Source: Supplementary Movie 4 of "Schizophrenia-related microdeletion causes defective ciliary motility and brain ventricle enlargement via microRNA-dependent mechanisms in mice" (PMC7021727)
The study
The authors use mouse models of 22q11 deletion syndrome, a chromosome deletion linked to schizophrenia, to study the brain ventricles and the motile cilia on the ependymal cells that line their walls. One gene in the deleted region is Dgcr8, which is needed to make microRNAs. They ask whether having only one working copy of it matters for these cilia.

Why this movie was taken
It shows cilia on the lateral ventricle wall in an acute brain slice from an 8-month-old Dgcr8+/– mouse (label at top left). Supplementary Movie 3 is the matching wild-type movie. Imaging is transmitted-light DIC: one greyscale panel, with no fluorescent marker. The frames do not label the wall, cilia or ventricle space. Printed scale bar 100 µm. There are 300 frames; the printed clock runs from 00:00 s to 04:59 s. Its format is not explained (possibly seconds and frame number, about 5 s in all), and the frame rate of this movie is not stated.

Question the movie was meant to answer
How do the cilia along the ventricle wall move in a Dgcr8+/– slice, and how alike is the movement from place to place and over time?

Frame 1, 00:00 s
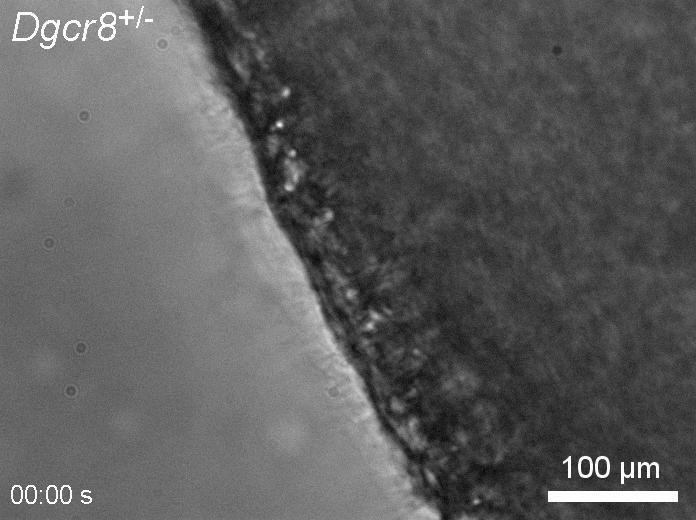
The lateral ventricle wall is lined by one layer of ependymal cells, each normally carrying a tuft of motile cilia that reaches into the cerebrospinal fluid. Here the cell-free fluid space (slice medium in this preparation) meets dense brain tissue along a smooth, continuous edge, which I read as the ependyma, with granular subventricular tissue just beneath it. The faint, hair-like fringe on the fluid side is most likely the cilia, seen by refraction alone.

In each cilium, known from other work, dynein motors burn ATP to slide microtubule doublets against one another, bending the shaft many times a second. Tufts with aligned basal bodies push fluid along the wall. Dgcr8 helps cut primary microRNA transcripts, so losing one copy could lower microRNAs that restrain particular genes, and ciliary beating might change as a result. The movie tests whether the tufts beat, how fast, and how uniformly along the wall.

At the start the wall is intact and the fringe runs along much of its length, uneven from place to place, so this slice has not simply lost its cilia. Gaps could be sparse tufts, tufts out of focus or a momentary beat position. A single still cannot show beating, and small round particles in the fluid may later report flow.

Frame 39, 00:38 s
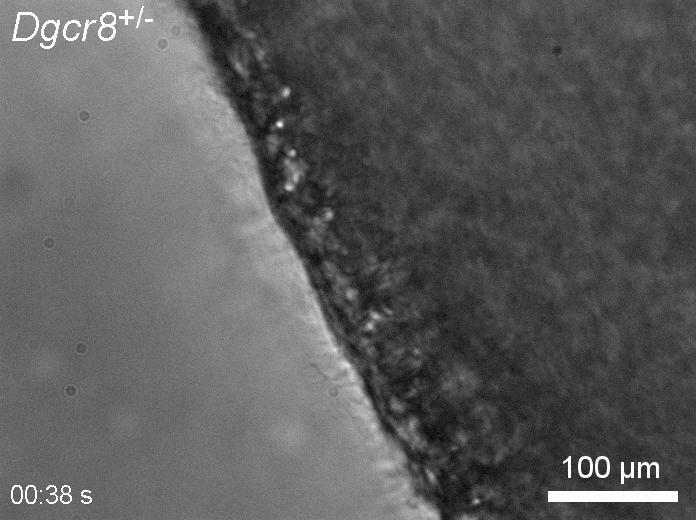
The ependymal cilia are moving. The fringe takes a different shape at each sampled moment, while the ependymal edge and the bright granular tissue beneath stay in place, so the movement belongs to the cilia and not to slice drift. On the lower stretch of wall, strands sweep between lying closer to the surface and reaching outward, and now a few extend obliquely into the fluid. The fringe also reshapes farther up, so motility is not confined to one tuft. This repeated bending and recovery fits dynein-driven beating and shows that one Dgcr8 copy still supports moving cilia here.

The fluid is moving too. Two very faint, defocused shadows, probably suspended debris or cells, are carried past. The clearer one travels up the wall and away from it, from roughly 40 to 170 µm off the surface between 00:27 and 00:36. Flow along the wall is what beating tufts would produce, but bath flow could also carry these bodies, so passive swaying of some cilia cannot be excluded by stillness of the fluid. The small round particles stay fixed even beside the cilia, so they are probably dirt in the optics or stuck debris and cannot report flow.

Neighbouring stretches hold different postures at the same moment, perhaps different beat phases.

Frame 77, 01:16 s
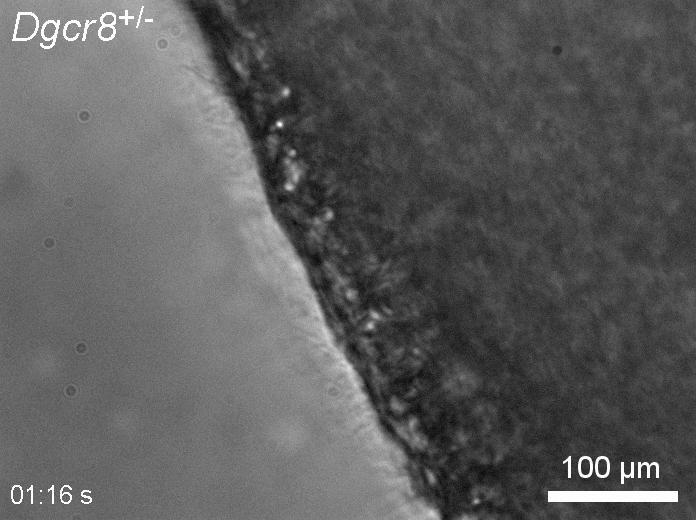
The ependymal cilia keep bending and recovering, with no sign of stopping. On the lower wall, the long strand that reached into the fluid at 00:38 is gone from that position. Neighbouring strands then lie closer to the wall, project again, and now form a row of short, roughly parallel strands slanting toward the upper wall. Near the upper end, where the fringe was faint, distinct strands now lean the same way. The ependymal edge and the tissue beneath hold still throughout, so repeated force generation within the cilia remains the best explanation.

The shared slant may reflect a common beat axis, since ependymal cells are known to align their basal bodies by planar polarity, but one shared posture does not prove synchrony. Between these stretches the fringe stays a soft haze with few resolvable shafts, yet it changes from frame to frame as strongly as the tufts on either side, so its cilia are moving too. Fast motion relative to the frame interval, blur through depth, or both could hide their shafts.

A faint pale body drifts slowly outward through the fluid, about 2 µm per frame, roughly a tenth as fast as the earlier shadows. Flow therefore probably differs with depth or distance from the wall.

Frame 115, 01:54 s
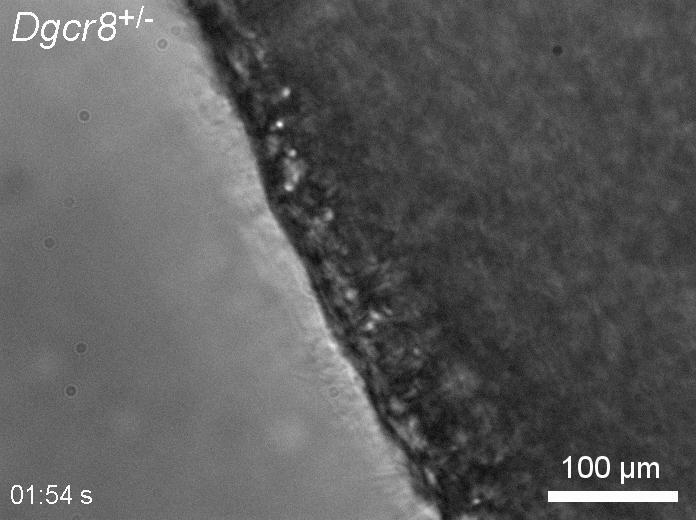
The ependymal tufts keep cycling between postures, and no stretch that was moving has stopped. On the lower wall, the slanted row of strands gives way to a low, blurred fringe, strands then project outward again, and by now they have softened into short, irregular tufts. Near the upper end, the distinct leaning strands curl, reshape and blur. The tissue beneath stays sharp and still, so dynein-driven bending remains the best explanation.

The shared slant did not persist, so it was a passing posture within the stroke rather than a fixed orientation. A tuft can also turn from resolvable strands to haze without any loss of cilia, probably through fast motion or bending out of focus. The same probably holds for the hazy wall between these stretches, which keeps changing from frame to frame as much as the resolved tufts.

If the clock runs at 60 frames per second, this interval lasts about 0.6 s. Ependymal cilia in other mouse slices beat near 11 Hz at room temperature (PMC2791093), so several strokes could fit within it, and a few widely spaced postures cannot give a frequency. The pale body in the fluid ends its outward drift by bending slightly toward the lower wall before leaving view near 01:37, a hint that the current is curved.

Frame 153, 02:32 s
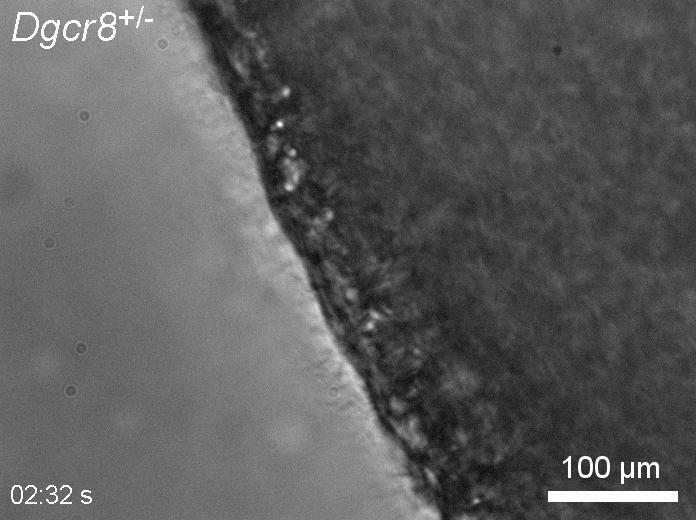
The ependymal cilia keep beating halfway through the recording, and a rhythm can now be read even in the hazy stretch between the two most active regions. Its brightness pattern repeats about every 12 frames on its lower part, which a bare or still wall would not do. A thin shaft also stands off this wall near 02:19 and is gone from that place by 02:26. Its cilia are therefore present and beating, and poorly resolved because of speed or focus.

On the lower wall, tufts pass through a soft fringe, clearer curved strands around 02:19 and a lower blur, then form short slanted strands again. The pattern there repeats about every 19 frames, and nearer the lower end about every 15, so these groups do not share one rhythm with the middle wall. No regular repeat stands out in the upper tufts so far. Such local repeats fit anchored cilia driven through a cycle, although a stroke faster than the frames could appear slowed by the sampling.

Dynein activity is evidently sustained with one Dgcr8 copy, but without a frame rate and a wild-type comparison its rate cannot be called normal or reduced.

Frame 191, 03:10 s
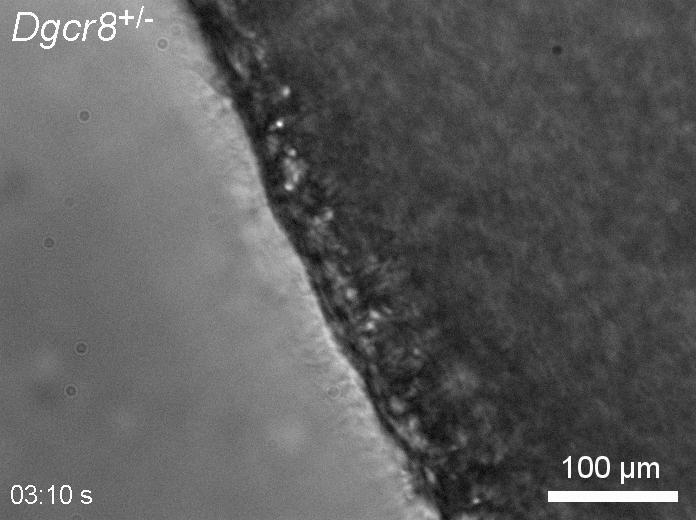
The lower-wall ependymal cilia repeat their stroke in postures that can be followed by eye. The short slanted strands at 02:32 extend farther into the fluid by 02:38, then thin out and curl closer to the wall around 02:51. Slanted strands resembling the first set are back by 02:57, and outward-reaching ones by 03:04. The pattern there repeats about every 19 frames, against 11-12 on the middle wall, so neighbouring stretches keep different rhythms. Cilia anchored at fixed basal bodies would revisit postures this way if their dyneins were switching bending direction cyclically. The interval need not equal one stroke, since faster strokes could be undersampled.

The upper tufts do not follow the same sequence: they are blurred at 02:32, show leaning strands by 02:57 and distinct, curled ones at 03:10, without a regular repeat that stands out.

The fluid carries a faint dark body past the wall in this interval. It appears off the lower wall near 02:53, travels toward the upper wall, turns outward around 03:03 and then bends back toward the lower wall, slowing from about 30 to 10 µm per frame. This arc shows a curved current, either a bath current or recirculation to which cilia may contribute. Motility persists without visible decline.

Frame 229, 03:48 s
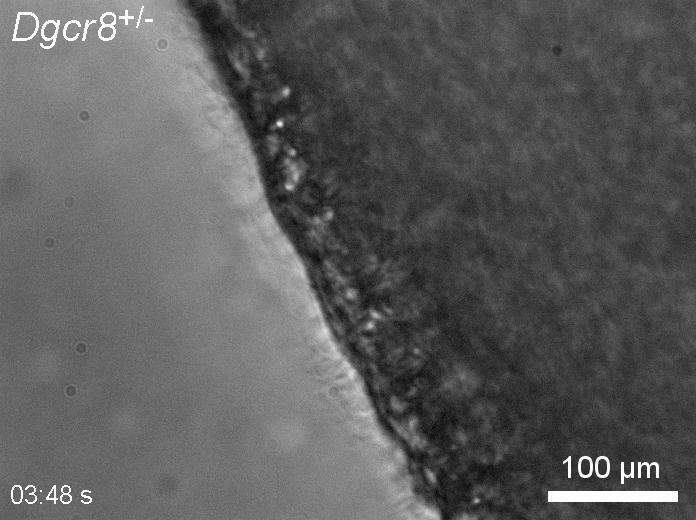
The upper-wall ependymal cilia revisit extended postures. Their curled tufts at 03:10 give way to longer, leaning shafts by 03:16, shorten into a low, irregular fringe at 03:23-03:29, reach out again at 03:35, blur at 03:42, and stand out as distinct, leaning shafts at 03:48. These returns fit cyclic dynein-driven bending, but no regular interval stands out in these tufts, unlike the lower and middle wall. Several groups overlapping in the view could hide a rhythm, so this is not evidence of an irregular beat in any one cilium.

Lower-wall tufts are also resolved as short, slanted strands at 03:48. Two separate groups being visible together is probably a passing overlap of phases. Along the middle wall, faint streaks lie at a low angle to the surface around 03:35-03:42, probably cilia swept nearly flat.

The fluid keeps to its curved course. The faint body from 02:53 leaves view near 03:15, and a second enters around 03:35, more than 100 µm from the wall, moving toward the upper wall, then outward, and by now beginning to bend back toward the lower wall at about 7 µm per frame. Two bodies following similar arcs point to a steady current rather than a chance path. The tissue beneath stays fixed, and motility shows no visible decline.

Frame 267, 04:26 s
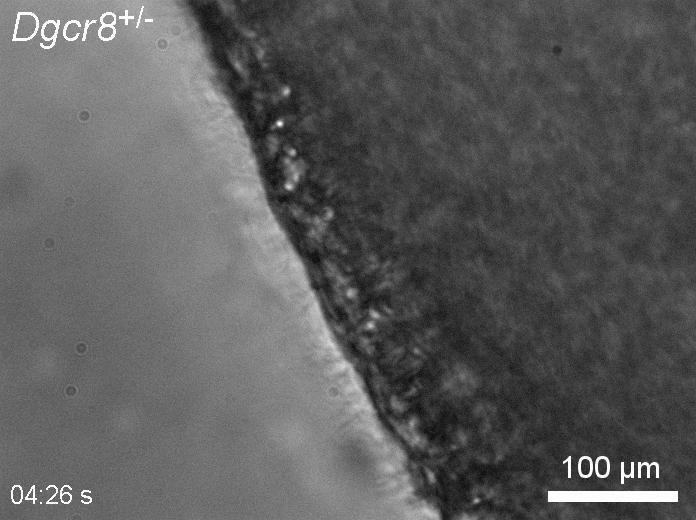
The ependymal cilia keep cycling, and the fluid beside them brings in a much larger body. The faint shadow deep in the fluid at 03:48 completes its arc, bending back toward the lower wall, and leaves view by about 03:58. A dark, defocused body then enters close to the lower tufts at 04:25 and by 04:26 has already moved some 40 µm up the wall. These are probably suspended debris or cells, unlike the fixed rings. The entry beside the tufts gives a first look at flow within about 30 µm of the cilia here, but cannot show that cilia drive it.

Lower-wall strands reach outward at 03:54, shorten into a low fringe at 04:01, extend again at 04:07, form a sharp curved row at 04:13 and flatten by 04:26. Anchored tufts regaining extended postures still favour active, dynein-driven strokes over drifting fluid alone. The upper tufts stay curled and distinct at 04:20 as the lower ones blur, so the local groups again differ in phase. The tissue beneath holds still.

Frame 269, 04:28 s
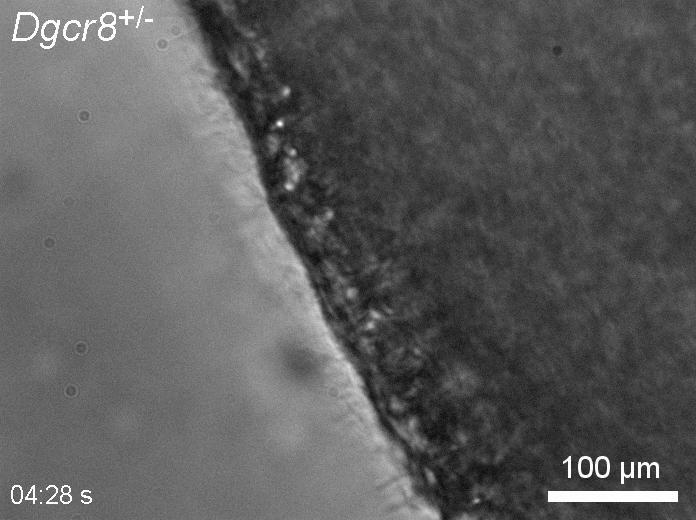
The fluid beside the ependyma is moving along the wall, and the large dark body shows it close to the tufts. Over three consecutive frames the body travels from beside the lower tufts toward the upper wall, roughly 53 µm and then 35 µm. It stays about 25-32 µm from the surface, so it is carried nearly parallel to the ependyma, in the same direction as the fainter bodies before it. Such flow is what beating, planar-aligned tufts would produce, but bath flow could also carry it, and several bodies on similar courses do not separate the two.

The cilia also change posture between these neighbouring frames: the lower strands blur at 04:27, and a few thin shafts stand out near the lower end at 04:28, when the upper tufts are sharper too. Parts of the stroke are therefore fast relative to the frame interval. If the frames are 1/60 s apart, the body moves at about 2-3 mm/s. Flow beside ciliated rat brain explants was about 22 µm/s in one study (PMC10442439), so this would probably be fast for cilia alone, which favours added bath flow or a longer frame interval.

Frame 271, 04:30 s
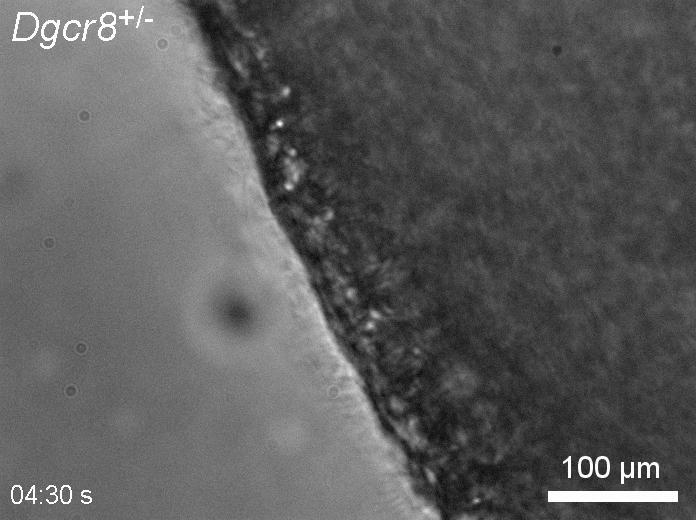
The fluid is now carrying the dark body away from the ependyma as well as toward the upper wall. It covers about 33 and then 29 µm in the two frame steps, while its distance from the surface grows from roughly 32 to 60 µm. My earlier reading of transport parallel to the wall therefore held only briefly. The body also looks darker and more compact, with a clearer halo, so it is probably changing depth too.

The body has slowed since it passed beside the lower tufts, where it moved about 53 µm in one step. Flow that is fastest near the wall is what ciliary driving would predict, but a current squeezed along the wall, or movement in depth, would look the same. The fainter bodies earlier also turned outward, so this is probably a standing feature of the current.

The tufts keep moving independently of the body's passage: shafts distinct near the lower end at 04:28 shorten and blur by 04:30, while a little farther up the wall a row of short, parallel strands becomes clearer. Upper tufts stay curled. Neighbouring groups still differ in posture, consistent with separate phases of active beating.

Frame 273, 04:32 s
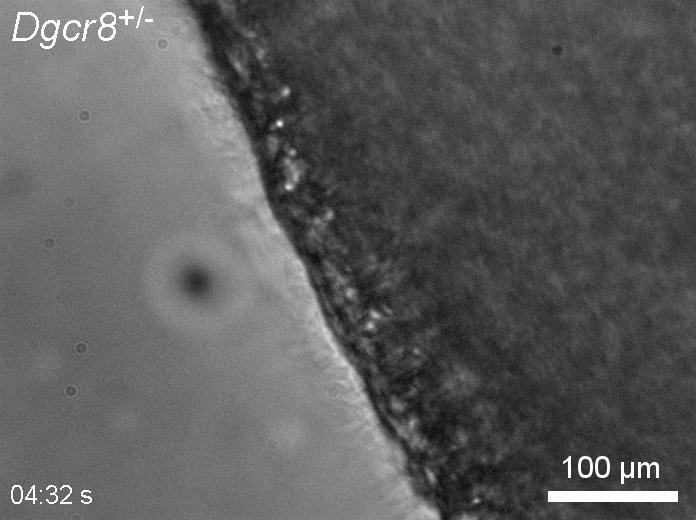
The fluid carries the dark body farther from the ependyma and toward the upper wall, but more slowly. It moves about 20 µm in each frame step, against roughly 30 µm before, while its distance from the surface grows from about 60 to 80 µm. This continues the slowing seen since it left the lower tufts, which cilia-driven flow would predict. A weakening bath current or movement in depth could also explain it, and the body's more compact look suggests its depth is still changing.

The cilia reshape within single frames. Between the lower and middle wall, thin shafts indistinct at 04:30 reach outward at 04:31 and shorten into a low fringe by 04:32, while short strands just below remain visible. Such brief extension fits a fast, dynein-driven stroke, with neighbouring tufts again at different phases. The upper tufts stay curled and change less.

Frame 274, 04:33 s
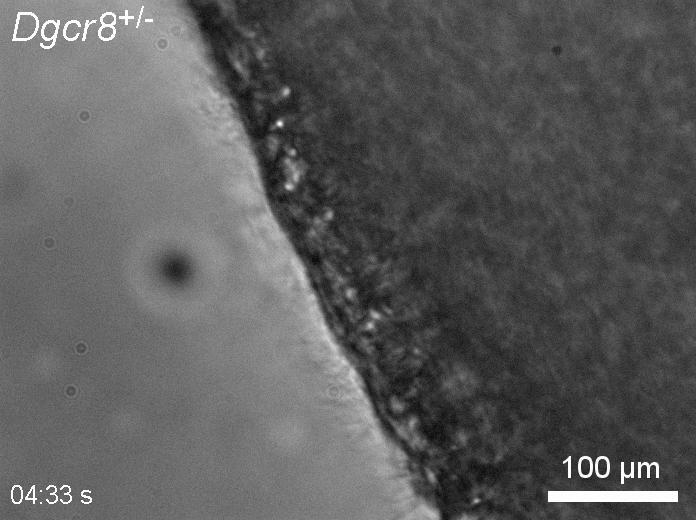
The fluid still carries the dark body away from the ependyma and toward the upper wall, but the slowing has nearly levelled off. It moves about 18 µm in this frame step, against roughly 20 µm in each of the two before, and now lies about 90 µm from the surface. Most of the step is still along the wall. Continued travel this far from the tufts weakens my case that slowing with distance points to ciliary flow; a bath current or larger recirculation, perhaps with a ciliary contribution, fits equally well.

The cilia reshape in the same step. The upper tufts change from fine streaks to a more curled, mottled fringe. On the middle wall, two hazy patches stand off the surface with a darker gap between them, as they have since the start, so this gap is not a passing posture. It probably marks a lasting boundary, either fewer cilia projecting there or an out-of-focus part of the slice edge. The changes belong to the fringe close to the wall at its base, where shafts keep sweeping. The tissue beneath stays still, so this movement again belongs to the cilia.

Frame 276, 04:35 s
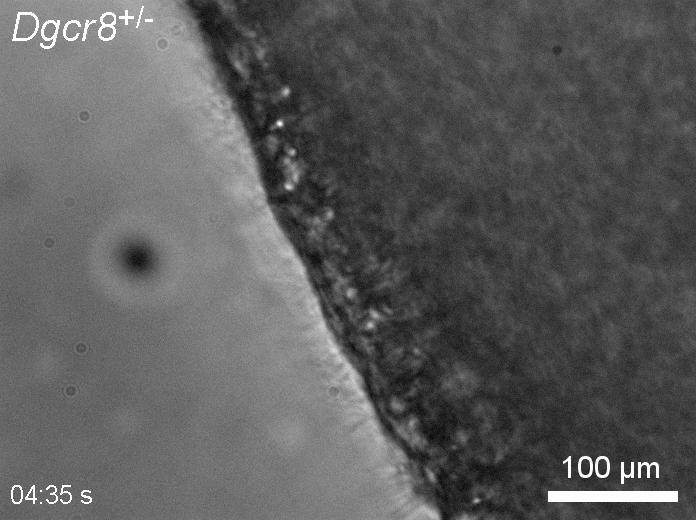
The fluid now turns the dark body away from the ependyma. It moves about 13 µm in the first frame step and 18 µm in the second, ending roughly 110 µm from the surface, and its outward travel now matches or slightly exceeds its travel along the wall. The smooth slowing I described has not continued. A curved path this far from the tufts, like the arcs of the fainter bodies earlier, suggests recirculation or a bath current more than direct ciliary transport, which would be expected to run mainly along the wall. Cilia could still be driving part of a larger loop.

The cilia reshape independently of the body. The upper tufts pass from a curled, mottled fringe through coarser slanted streaks to a finer, shorter fringe. The lasting gap between the two middle-wall patches stays in place, while the fringe at its base changes in each frame, as moving cilia would make it do. Short shafts still project from the lower wall. Dynein-driven bending therefore continues, with regional differences in posture.

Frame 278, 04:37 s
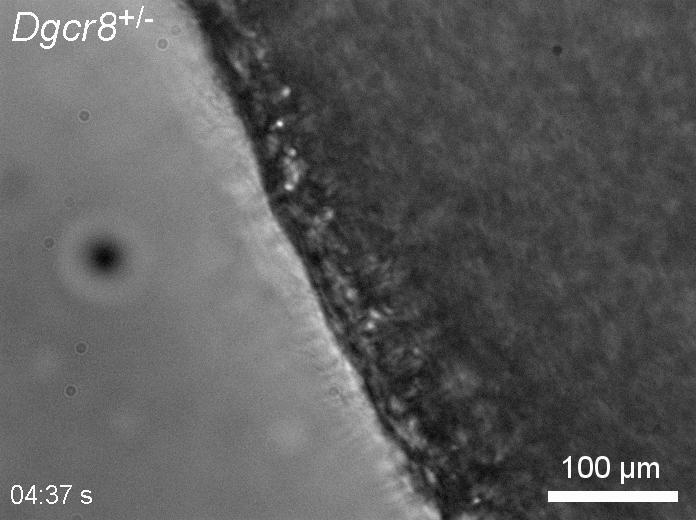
The fluid now carries the dark body mainly away from the ependyma. The body moves about 11 µm and then 14 µm in successive frame steps, ending roughly 135 µm from the surface, and its outward travel is now nearly twice its travel along the wall. This extends the turn seen by 04:35 and strengthens the case for recirculation or a bath current at this distance. Cilia-driven flow could still feed a larger loop, but the body's path no longer reports the direction in which nearby tufts push.

The cilia keep reshaping on their own schedule. Some upper tufts go from a short, fine fringe to longer slanted streaks by 04:37, while the projecting shafts near the lower end soften into a low, blurred fringe. The two middle-wall patches persist with changing outlines, probably tufts bending partly out of focus. With the tissue beneath still, these opposite changes fit local dynein-driven strokes in different phases, not one passing current bending every tuft alike.

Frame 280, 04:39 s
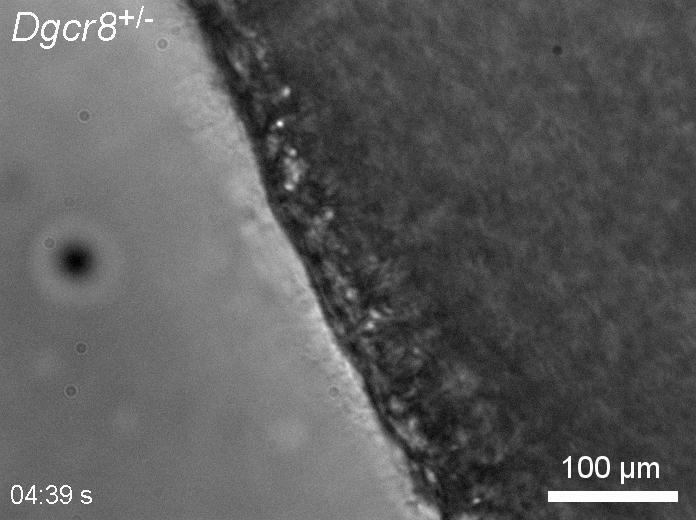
The fluid now carries the dark body mostly away from the ependyma. It moves about 11 µm in each of the two frame steps, so its pace is steady, and it ends roughly 155 µm from the surface with only about a third as much travel along the wall as outward. This continues the turn noted by 04:37 and fits recirculation or a bath current. Tufts could still feed such a loop, but at this distance the path says little about their stroke.

The cilia keep bending. The slanted upper streaks soften and then give way to a broader, mottled fringe with fine, wispy tips. The gap between the two middle-wall patches is present at both 04:38 and 04:39 and looks deepest at 04:39, when the neighbouring fringe is briefly brighter beside it. The gap itself is a lasting feature, so only this brief deepening can be read as movement, probably of tufts along its edges. On the lower wall, the short strands blur into a narrower, lower fringe, so dynein-driven strokes continue there too, while the tissue beneath stays fixed.

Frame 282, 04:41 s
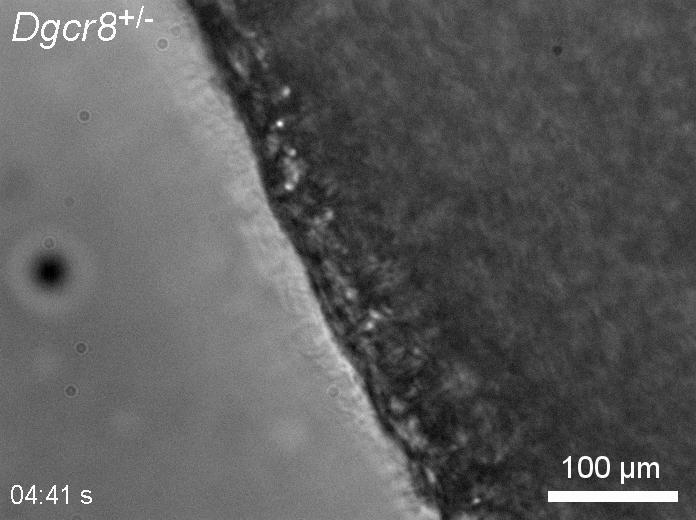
The middle-wall ependymal cilia show movement at the base of the lasting gap. The darkening of 04:39 is gone at 04:40, when distinct shafts reach obliquely into the fluid beside it, and these soften into a mottled patch by 04:41. So cilia sweep the wall here, although farther out the gap stays visible in all of these frames and is not opened and closed by the stroke.

The upper tufts change from a broad, mottled fringe to coarser streaks, then to a row of fine, roughly parallel streaks. On the lower wall, short strands become easier to see again by 04:41. With the tissue beneath still, these separate changes fit locally timed dynein-driven bending.

The fluid carries the dark body about 9 and then 13 µm, to roughly 175 µm from the surface, with almost no travel left along the wall. The uneven steps could reflect pulsing flow or uneven frame timing, so the steady pace I noted at 04:39 did not last. Recirculation or a bath current remains likeliest.

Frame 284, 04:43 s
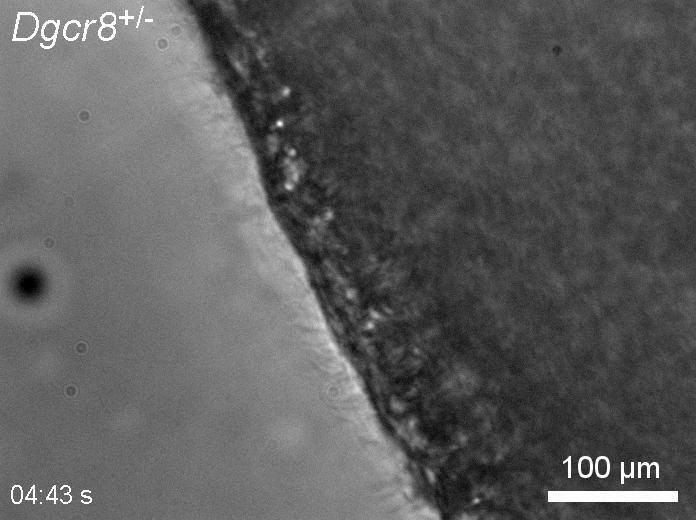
The ependymal cilia on the stretch from the middle to the lower wall extend over this interval. The soft fringe at 04:41 is still low at 04:42, then becomes a row of distinct shafts slanting into the fluid by 04:43. The upper tufts pass through a mottled fringe before fine, wispy streaks stand out again. The gap between the middle-wall patches holds its place and depth, so the strokes nearby do not fill it. With the tissue beneath fixed, the local changes continue to fit dynein-driven strokes.

The fluid carries the dark body straight away from the wall, about 8 and then 11 µm, to roughly 195 µm from the surface. Short and long steps have alternated in several recent pairs, so uneven frame timing now seems likelier than the pulsing flow I suggested. Over each pair, travel has fallen from about 30 µm near 04:35 to 19 µm, so the current is probably weakening with distance, though movement in depth could contribute.

